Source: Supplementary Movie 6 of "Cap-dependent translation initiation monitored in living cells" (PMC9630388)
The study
The authors tag translation initiation factors with fluorescent dyes and follow their diffusion in living fibroblasts and neurons, using fluorescence correlation spectroscopy and single-particle tracking, to study how the factors bind mRNA. eIF4E binds the 5' cap of mRNA; eIF4G is its partner in the eIF4F complex.

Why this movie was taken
To watch both factors at endogenous levels, avoiding overexpression. Mouse embryonic stem cells with Halo-tag knocked into Eif4e and SNAPf-tag into Eif4g were differentiated into neurons, then activated by washing out the sodium channel blocker tetrodotoxin (TTX). Both channels show the same dendrite and were recorded simultaneously: left, JF549 Halo-eIF4E (green); right, JF646 SNAPf-eIF4G (magenta). Bright spots are single labelled molecules. The paper gives a 50 Hz frame rate for this experiment. A clock is printed in each panel, but its units are not stated and it may not be real time. No scale bar is given.

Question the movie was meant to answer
How do individual eIF4E and eIF4G molecules move in a dendrite of an activated neuron, and how do their movements compare?

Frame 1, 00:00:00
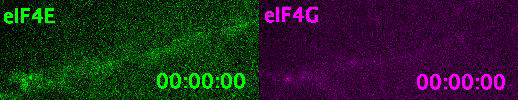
This dendrite probably makes some of its own proteins from local mRNAs, and the two tagged factors help start that synthesis. eIF4E grips the mRNA's 5' cap, while eIF4G, a much larger scaffold, binds eIF4E, the helicase eIF4A and, through eIF3, the small ribosomal subunit. In other work, 4E-BPs block eIF4G's site on eIF4E, and neuronal activity can relieve that block through mTORC1. TTX washout lets the neuron fire again, so the movie asks how each factor moves once synapses are active: free molecules should diffuse quickly, whereas those held on mRNAs or ribosomes should slow or stay put.

At the start, eIF4E is spread along the whole visible dendrite as a diffuse haze, with a few brighter spots clustered toward one end. The haze probably comes from many small molecules moving too fast to resolve within one exposure, though autofluorescence may contribute. eIF4G is fainter and sparser, with a distinct spot near that same end and a weaker one farther along; the close-up, at the dendrite's other end, resolves no convincing molecule above noise. Both factors are therefore present in the dendrite, but one frame cannot show whether the spots are mRNA-bound or whether neighbouring eIF4E and eIF4G share a complex.

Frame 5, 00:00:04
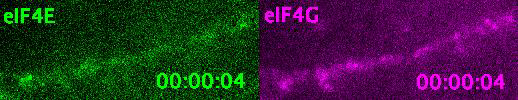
EIF4G now shows up along the whole dendrite, concentrated in discrete patches with a fainter continuous signal between them. Two neighbouring spots stand out at the far end, where none could be resolved before. This is probably not a sudden influx: the signal also rose outside the dendrite, so brighter excitation or display scaling likely revealed eIF4G already there. The earlier impression that eIF4G was sparser than eIF4E therefore probably reflected a dim first frame.

The patchiness fits a large scaffold lingering on mRNAs or initiation complexes, although crowded molecules or thicker stretches of dendrite could look the same. eIF4E stays more diffuse, but a bright cluster persists near the same end as before, suggesting that some molecules there are held or that the site is repeatedly occupied. An eIF4G patch lies close to it, yet other bright sites do not match exactly, so proximity alone does not establish shared eIF4F complexes.

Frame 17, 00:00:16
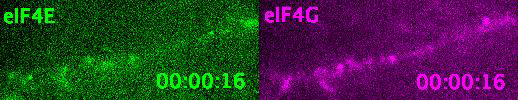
EIF4E keeps redistributing along the dendrite, while part of the eIF4G signal stays in place. Between clock 4 and 16, eIF4E spots appear at different sites, and the cluster near one end shrinks to weak spots. In the close-up, a diffuse patch gives way to a compact spot, then to two separate bright areas, one elongated. This fits brief pauses between fast excursions, perhaps short-lived mRNA binding, but blinking, focus changes or different molecules arriving could look the same, so these spots cannot be linked into tracks.

eIF4G shows two behaviours. A spot toward the opposite end remains near one position, as expected for a molecule held on an mRNA or initiation complex, although replacement is possible. Elsewhere, one spot appears by clock 12 and is gone by 16. The two broad patches that dip off the shaft keep their shapes, so I now think they probably mark spines, branches or local pools rather than individual lingering molecules.

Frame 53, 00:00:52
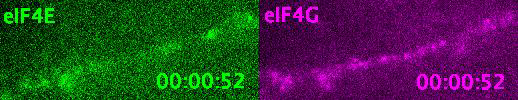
One eIF4G molecule, or a small group, is held midway along the shaft while eIF4E around it mostly keeps changing. This eIF4G spot stays in place from clock 16 to 48 and has faded by 52, when weaker spots flank its position. At the paper's 50 Hz, with the clock counting one unit per frame, that is about 0.6 s, far too long for free diffusion. It fits binding to an mRNA or initiation complex, ended by release or bleaching, although successive arrivals could mimic it.

eIF4E sits at that same point at clock 16 but shows no matching compact spot afterward. This suggests a brief joint visit, with eIF4E leaving first, but one overlap may be chance, and unlabelled or dark eIF4E could remain.

eIF4E is not always so fleeting. Farther along the shaft it is compact at one site from 16 to 28 and again from 40 to 52, so one molecule may be held there with a dark gap, or a second may bind at the same place. eIF4G appears there only off and on. eIF4E also brightens at 52 in one side patch where eIF4G persists, which supports a shared spine, branch or pool but does not demonstrate increased recruitment.

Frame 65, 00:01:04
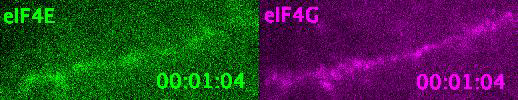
EIF4G takes a new site just past the shaft's midpoint, while the earlier mid-shaft site nearby is occupied again. The new spot appears at clock 56 and remains bright at 60 and 64, looking elongated along the dendrite at 60. The mid-shaft site, weak at 52, recovers at 56 and 60. Two neighbouring holding points are therefore in use, perhaps on separate mRNAs. The recovery could be renewed binding, dye blinking or a neighbouring molecule moving in, so the loss at 52 need not have been release or bleaching. eIF4E passes both places without settling.

The row of separate eIF4G spots elsewhere blurs into a more continuous line, so much of this scaffold probably moves too, and a held spot describes only part of the pool.

eIF4E's compact spot on the far shaft weakens at 56 and is gone by 60, leaving a diffuse streak. Its brightening in the side patch also fades, although eIF4G remains there: that rise was a passing fluctuation, not lasting recruitment. By 64, eIF4E forms a diffuse band across the base of the side patches, consistent with rapid exchange.

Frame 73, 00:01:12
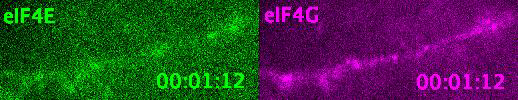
EIF4G is held at three places along the shaft while eIF4E keeps moving past. The site just past the midpoint, filled since clock 56, is still occupied at 68 and 72. The mid-shaft site strengthens over the same images, after dimming at 64. Nearer the side patches, a weaker spot at 64 brightens at 68 and remains at 72. Holding therefore recurs at several places, as expected if mRNAs or initiation complexes are scattered along the dendrite, although dense stretches of shaft would also keep producing spots.

eIF4E blurs into a haze at 68, then forms compact patches at 72. One lies close to the eIF4G site near the side patches, and another near a broad eIF4G patch on the far shaft, but a third has no distinct eIF4G partner. eIF4E may be joining eIF4G already in place, though one coincidence cannot show binding.

eIF4G also brightens in the endmost side patch without a matching eIF4E rise, so the two factors fluctuate there at least partly independently.

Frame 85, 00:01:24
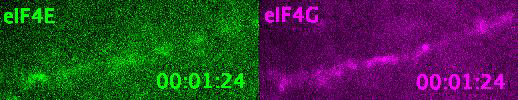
EIF4G keeps its site just past the shaft's midpoint, and eIF4E later appears beside it. This eIF4G spot, in place since clock 56, is present in every image here: clear at 76, stretched along the shaft at 80 and compact again, at its brightest, at 84. By then it has lasted about 0.6 s. This fits a scaffold tethered to an mRNA that itself moves slightly, although exchange among nearby molecules could look the same. eIF4E is only haze there at 76 and 80, then forms a patch at 84: perhaps a cap-bound eIF4E meeting eIF4G already in place, or a chance passage.

The two other eIF4G sites diverge. The one near the side patches loses its bright spot by 76, so any joint visit with eIF4E at 72 was brief. The mid-shaft one persists, weaker at 76 and bright at 80, then joins a longer streak at 84, suggesting that neighbouring molecules arrive.

eIF4E meanwhile spreads into a nearly continuous band at 80, then gathers near the side patches at 84 without an exact eIF4G match, again showing the more rapid redistribution.

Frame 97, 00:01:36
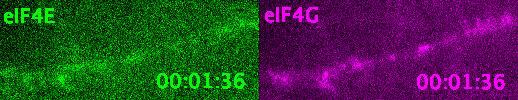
EIF4G stays at the site just past the midpoint, while eIF4E turns over around it. The eIF4G spot has now held since clock 56, stretching slightly along the shaft at 88 and 92 and compact again at 96. That is about 0.8 s, which favours tethering to an mRNA or initiation complex over free diffusion, though exchange within a local cluster remains possible. The eIF4E patch beside it at 84 is gone by 88, so their meeting was brief or only a passage.

The neighbouring eIF4G streak breaks up, leaving the small mid-shaft spot from 88 to 96. eIF4E gathers near it at 88 and 96 but not clearly at 92, which could be repeated short visits or chance. A further eIF4G spot settles on the shaft at the base of the inner side patch from 88 onward.

eIF4E also forms a compact spot in the inner side patch at 92 and remains there, more diffuse, at 96. eIF4G occupies the same patch throughout, so eIF4E was probably confined or briefly bound there; a shared complex is not shown.

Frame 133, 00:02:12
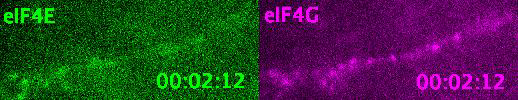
EIF4E settles in the outer side patch, its first prolonged stay, while eIF4G ends one long hold on the shaft. From about clock 100 a compact eIF4E spot stays at one point in the outer patch in every image to 132, some 0.6 s so far, alongside persistent eIF4G. It is probably held on an mRNA or other large structure there, or confined by the patch; a shared eIF4F complex is possible but not shown.

On the shaft, eIF4G leaves the site past the midpoint by 124, after about 1.3 s with a dim moment near 104, and the spot at the base of the inner patch also vanishes by 124, after about 0.7 s. Release or bleaching could end either. The mid-shaft eIF4G spot persists through 132, dimming at 112, so this site has been occupied for most of the movie so far; one tethered scaffold or successive molecules would both fit.

Elsewhere eIF4E still turns over: it lingers weakly in the inner patch until about 116, then spreads along its base, and at 104 it flashes beside eIF4G at the far end and is gone by 108, perhaps a brief encounter.

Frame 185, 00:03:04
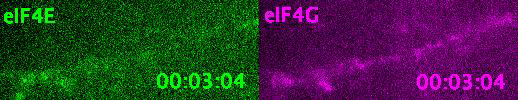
EIF4E remains fixed in the outer side patch, while eIF4G gives up one shaft site and takes another. The outer-patch eIF4E spot is present in essentially every image, so it has now stayed about 1.7 s, very unlike the haze elsewhere. One bound molecule, or a few in a confined compartment, could do this.

The mid-shaft eIF4G spot is compact until 140 and weak from 144 onward, returning only in flashes. Its site had been occupied, with short dim moments, since about clock 8, or 2.6 s. A short way along, eIF4G collects at a new point by 132, is brightest at 160 and is lost by 168: about 0.6 s, with small shifts that suggest a mobile tether or exchange. eIF4E forms no matching compact spot there, so this eIF4G may be held through other contacts, since in biochemical work it also binds RNA, eIF3 and the small ribosomal subunit directly (PMC11063902), or its eIF4E partner may be dark. Near the side patches, eIF4G repeatedly occupies the same short stretch of shaft.

eIF4E gathers on the far shaft at about 156 to 160 and thins by 168. It gathers in the inner patch from 172 to 184, where eIF4G is also present, as in a shared compartment.

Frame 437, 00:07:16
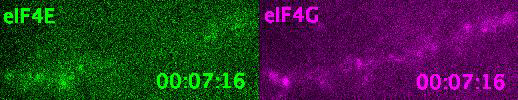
EIF4E ends its long stay in the outer side patch after about 5 s, and another eIF4E then travels slowly along the dendrite. The outer-patch spot keeps one position and similar brightness from about clock 100 to 364, then is lost within a few images, as when a single bound molecule releases or bleaches. eIF4G is present in the patch throughout, so the two may share an mRNA or merely a compartment. From 372 to 436 an eIF4E spot moves steadily from between the side patches toward the outer one, covering roughly 40% of the distance between them in 1.3 s. Such slow one-way motion suggests a large cargo, perhaps a transported mRNA, though drifting diffusion or linked passers-by remain possible.

Midway along the shaft, eIF4E and eIF4G appear together at 300, stay until about 312, dim together at 316 and reappear at 320. This 0.4 s pairing is the clearest candidate yet for a joint complex, despite a slight offset between them.

eIF4G also occupies the far end for long periods, without a lasting compact eIF4E partner. In the inner patch eIF4E gathers at 436 while eIF4G is weaker, so most molecules there are probably not locked in one complex.

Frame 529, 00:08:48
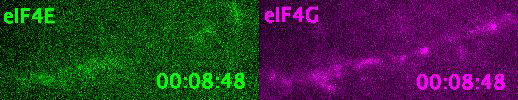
EIF4G is caught and held on the shaft just short of the far end, while eIF4E makes only fleeting visits. A bright eIF4G spot appears abruptly at clock 480 at a place that was mostly dim before, and stays there through 528, about 1 s so far, at fairly steady brightness. That fits one molecule tethered to an mRNA or initiation complex; no eIF4E spot accompanies it, so its partner may be absent or dark.

eIF4E does meet eIF4G midway along the shaft: at 452 both form compact spots at nearly the same point. eIF4E is gone by 456, while eIF4G still occupies that stretch at 468. This could be a joint complex that eIF4E leaves first, but a chance crossing lasting one image would look the same.

eIF4G also occupies a point just off the shaft, compact from about 456 to 496 and faded by 512, about 0.8 s. It probably sits in a spine or thin side branch; eIF4E has no matching spot there.

Near the dendrite's end, eIF4E gathers between the two patches at 496, in the inner patch at 512, and spreads back along the shaft between them by 528, just as eIF4G strengthens around the inner one, so the two again fluctuate separately.

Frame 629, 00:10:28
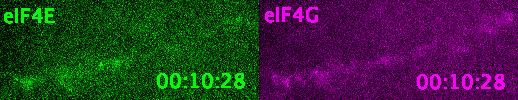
EIF4G lets go of its brightest shaft sites, and much of it then looks mobile or unresolved. The spot held near the far end since clock 480 keeps its place and brightness to 544, then vanishes within two images. It lasted about 1.3 s, and the sudden loss is what a single molecule releasing or bleaching would give. The compact spot past the midpoint at 528 is gone by 544; a faint one returns there at 576 and 612 but not at 596, which suggests a favoured site visited repeatedly or a slightly thicker stretch of shaft. A weaker eIF4G spot on the shaft just before the inner patch stays from about 476 to 600, roughly 2.5 s. By 612 eIF4G forms a nearly continuous line, and by 628 a dimmer one with few distinct spots; bleaching may contribute.

eIF4E concentrates instead around the side patches. It gathers in the inner patch at 596 and stays there more diffusely through 628, while eIF4G remains in both patches, consistent with a shared compartment with exchange. On the near shaft, eIF4E forms a short bright streak at 628 beside only weak eIF4G, so its pauses need not depend on visible eIF4G.

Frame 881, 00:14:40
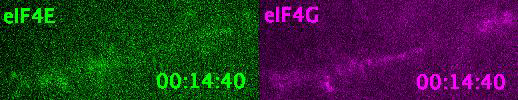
EIF4G is held briefly at two shaft sites, while eIF4E pauses for shorter or weaker spells in changing places. Just past the side patches, an eIF4G spot switches on by clock 804, keeps steady brightness to 832 and is gone by 836, about 0.6 s. The sudden start and stop fit one molecule binding and then releasing or bleaching. Just short of the far end another stays from 784 to about 808, some 0.5 s. At the far end itself eIF4G is compact at 672 and 840 and spread or weak around 752; this place is bright for much of the movie so far, so a thicker or denser stretch may explain its returns as well as rebinding. eIF4E has no matching lasting spot at these sites. Between them eIF4G often forms a line along the near shaft, probably many mobile or closely spaced molecules.

eIF4E forms a bright spot beside the inner side patch at 672, dispersed by 712, and a sharp flash on the far shaft at 768, each too short to track. At 880 its haze overlaps the near-shaft eIF4G line, which does not show binding.

The inner patch also loses much of its eIF4G at 840 and regains a compact spot by 880, so it behaves as an exchanging pool rather than a fixed store.

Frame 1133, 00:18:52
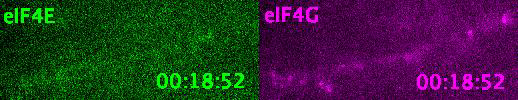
EIF4G holds a point on the dendrite between the two side patches for over 2 s, while eIF4E is held elsewhere for about 1 s. The eIF4G spot appears at clock 944 in a place that was dim, stays bright to about 1056, then drops to roughly half and fades by 1088. At 20 ms per clock unit that is 2.2 s, which strongly favours tethering to an mRNA or initiation complex; the stepped fading suggests more than one molecule. No eIF4E spot stays with it.

eIF4E is meanwhile held at the edge of the near shaft: faint at 908, clear in nearly every image from 924 to 976, then lost between one image and the next. eIF4G shows no steady spot there. eIF4E can therefore be retained without visible eIF4G, perhaps on a cap, with 4E-BP on another particle, or with a dark eIF4G partner. A second eIF4E spot in the outer patch at 964 is gone by 1008, as in a brief visit.

Two shaft sites, midway and past the midpoint, carry eIF4G at both 964 and 1008. By 1132 it concentrates instead at two points toward the far end, where eIF4E forms only a loose cluster beside one of them.

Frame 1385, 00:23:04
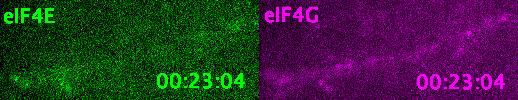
EIF4G returns to a favoured point on the far shaft, while eIF4E gathers again in the side patches. The eIF4G spot there at clock 1132 is lost by 1176, back in every image from 1288 to 1320 (about 0.7 s), gone at 1344 and briefly present at 1384. That pattern fits repeated binding to one mRNA or local cluster better than one unbroken hold, though blinking or defocus could mimic it. eIF4E shows no matching compact spot at these returns, so eIF4E may be absent or dark. Short of the midpoint, a weaker eIF4G spot persists from about 1216 and is brightest from 1308 to 1360, almost 3 s in all, also without steady eIF4E.

On the near shaft, both factors form overlapping streaks at 1176, perhaps a brief shared visit. eIF4E makes a bright flash there at 1196, and at 1300 a sharp spot farther along without an exact eIF4G match, gone by 1344.

eIF4E is found in the inner patch from 1300 to 1384, but eIF4G is weak there until it recovers by 1384, again suggesting independent exchange.

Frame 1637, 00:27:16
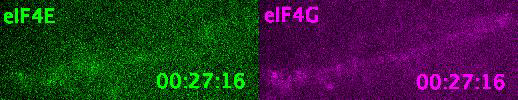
EIF4G is held past the midpoint for over a second, and eIF4E later begins a slow, steady movement near the outer patch. The eIF4G spot rises from about clock 1420, stays at one point to 1480 and is gone by 1484, about 1.2 s. It fades partway through, so it may contain two molecules. No eIF4E joins it. The clean start and stop at an otherwise dim place fit binding to an mRNA or initiation complex, ended by release or bleaching. A spot at 1512 nearer the midpoint may be a new arrival.

eIF4E appears beside the outer patch at 1564 and creeps along the dendrite toward it through 1636, barely a tenth of the distance between the patches in 1.4 s. eIF4G nearby does not shift with it, so this is not movement of the dendrite; eIF4E is probably on something large and slow, such as an mRNA particle. A faint eIF4E spot also settles midway along the shaft by about 1600 and remains at 1636, without steady eIF4G.

The far end stays filled with eIF4G from 1424 to 1592, more than 3 s, which favours a dense stretch or repeated refilling. eIF4E's sharp spot in the outer patch at 1468, beside eIF4G, is dispersed by 1512, consistent with a brief encounter.

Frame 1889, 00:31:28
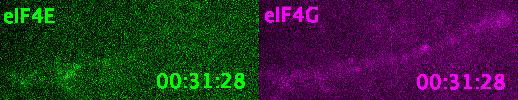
EIF4E completes a slow approach to the outer patch and leaves a long mid-shaft stay, so it too can be held for seconds. The eIF4E spot creeping along the dendrite since clock 1564 reaches the base of the outer patch and is lost after 1696, having lasted about 2.6 s. The mid-shaft eIF4E spot present since about 1600 stays until 1704, 2.1 s, then disappears abruptly. A third, weaker one stays close by from about 1772 to 1840. No steady eIF4G spot accompanies any of these. An mRNA cap, a repressed particle carrying 4E-BP, or an eIF4E–eIF4G pair with dark eIF4G could hold them.

eIF4G is held on the far shaft from 1676 to about 1736, 1.2 s, with a slight shift along it. At the far end it persists through 1804 and turns more diffuse by 1848. Past the midpoint, a spot at 1680 is gone by 1720, and another lies close by at 1888, so this stretch is revisited.

eIF4E also makes a sharp near-shaft spot at 1680 matching a weaker eIF4G spot, dispersed by 1720: a brief joint complex or chance crossing. By 1888 it gathers beside the inner patch, where eIF4G is only weak.

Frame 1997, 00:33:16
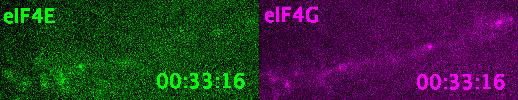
EIF4G moves among nearby sites on the shaft while eIF4E spreads and regathers over about 2 s. On the near shaft, eIF4G lies in a short streak at clock 1924, forms a compact spot there at 1944, shifts toward the side patches at 1960 and is compact again slightly beyond its former point at 1976. These images are 0.3 to 0.4 s apart, so this could be one loosely tethered scaffold or, as easily, different molecules stopping at clustered sites. Past the midpoint, the bright eIF4G spot at 1888 is gone by 1904, and another appears close by at 1996, which again favours a repeatedly visited stretch.

eIF4E makes a sharp spot on the far half of the shaft at 1944, where eIF4G had been held between 1420 and 1480, and is gone by the next image at 1948. No eIF4G accompanies it now, so it may touch a cap alone, meet dark eIF4G, or simply be passing. eIF4E is mostly haze at 1960, then regathers near the side patches. At 1996 its compact spot lies very close to a weaker eIF4G spot on the near shaft: possibly a brief shared complex, possibly chance.

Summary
EIF4E binds the mRNA cap and eIF4G scaffolds the initiation machinery on it, so both should slow when they join an mRNA. The clock counts one unit per frame, so at 50 Hz the movie covers about 40 s. eIF4E is mostly haze that redistributes within a fraction of a second, yet some eIF4E is held for seconds: in the outer side patch from 00:01:40 to 00:06:04 (about 5 s), at the edge of the near shaft from 00:15:08 to 00:16:16, and midway along the shaft from 00:26:40 to 00:28:24. eIF4G forms more, brighter and longer-lasting spots. Its clearest holds start and stop abruptly at otherwise dim places: 00:08:00 to 00:09:04, 00:15:44 to 00:17:36, 00:23:44 to 00:24:40 and 00:27:56 to 00:28:56, each about 1 to 2 s. The likeliest picture is scattered mRNAs or initiation complexes that retain each factor for a while, with eIF4G retained more often. Both factors lose about a third of their dendritic signal, mostly in the first 12 s, probably by bleaching. This movie has no TTX-silenced counterpart, so none of it can be attributed to activation.

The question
Partly answered. Most visible eIF4E moves faster and pauses more briefly than eIF4G: about 8% of eIF4G spots on the shaft are found again over at least 0.4 s, against 2% for eIF4E. Part of that gap comes from places where eIF4G is always dense, and from eIF4E spots lying nearer the noise. The difference is one of proportion, since a minority of eIF4E is held as long as any eIF4G. Joint behaviour is rare: eIF4E spots on the shaft coincide with an eIF4G spot 14% of the time, against 12% expected by chance. The best candidate pair appears and dims together midway along the shaft from 00:05:00 to 00:05:20. Hold times can end by bleaching as well as release, and the images compared lie 80 ms apart, so diffusion coefficients and true binding times are not measured here.

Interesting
1. eIF4E is held for seconds without steady visible eIF4G (00:15:08 to 00:16:16; 00:26:40 to 00:28:24). It may sit on a cap bound by 4E-BP or another partner, or its eIF4G may be unlabelled. Confident in the holds, unsure of the cause. Measure labelled fractions, then see whether an mTOR inhibitor lengthens or multiplies these holds.

2. eIF4E sometimes moves slowly in one direction, from between the side patches toward the outer one (00:06:12 to 00:07:16; 00:26:04 to 00:28:16), while eIF4G nearby stays put. It could ride on a transported mRNA. Moderately sure of the motion, less of the cargo. Label an mRNA such as Arc alongside eIF4E and depolymerise microtubules.

3. eIF4G is often held without eIF4E (00:08:00 to 00:09:04; 00:23:44 to 00:24:40) and revisits the same points (far shaft, 00:18:52 to 00:23:04). It may stay through RNA, eIF3 or the small ribosomal subunit (PMC11063902). Many favoured points are bright in both factors on average, so thicker stretches of dendrite could explain part of the recurrence. Add a volume marker, and compare after blocking eIF4E–eIF4G binding with 4EGI-1.

4. In the side patches the two factors' fluctuations are uncorrelated or nearly so (for example 00:21:40 to 00:23:04). They may be spines or branches that confine each factor separately. Confident in the fluctuations, unsure of identity. Add a postsynaptic marker, then photobleach single patches with and without TTX.

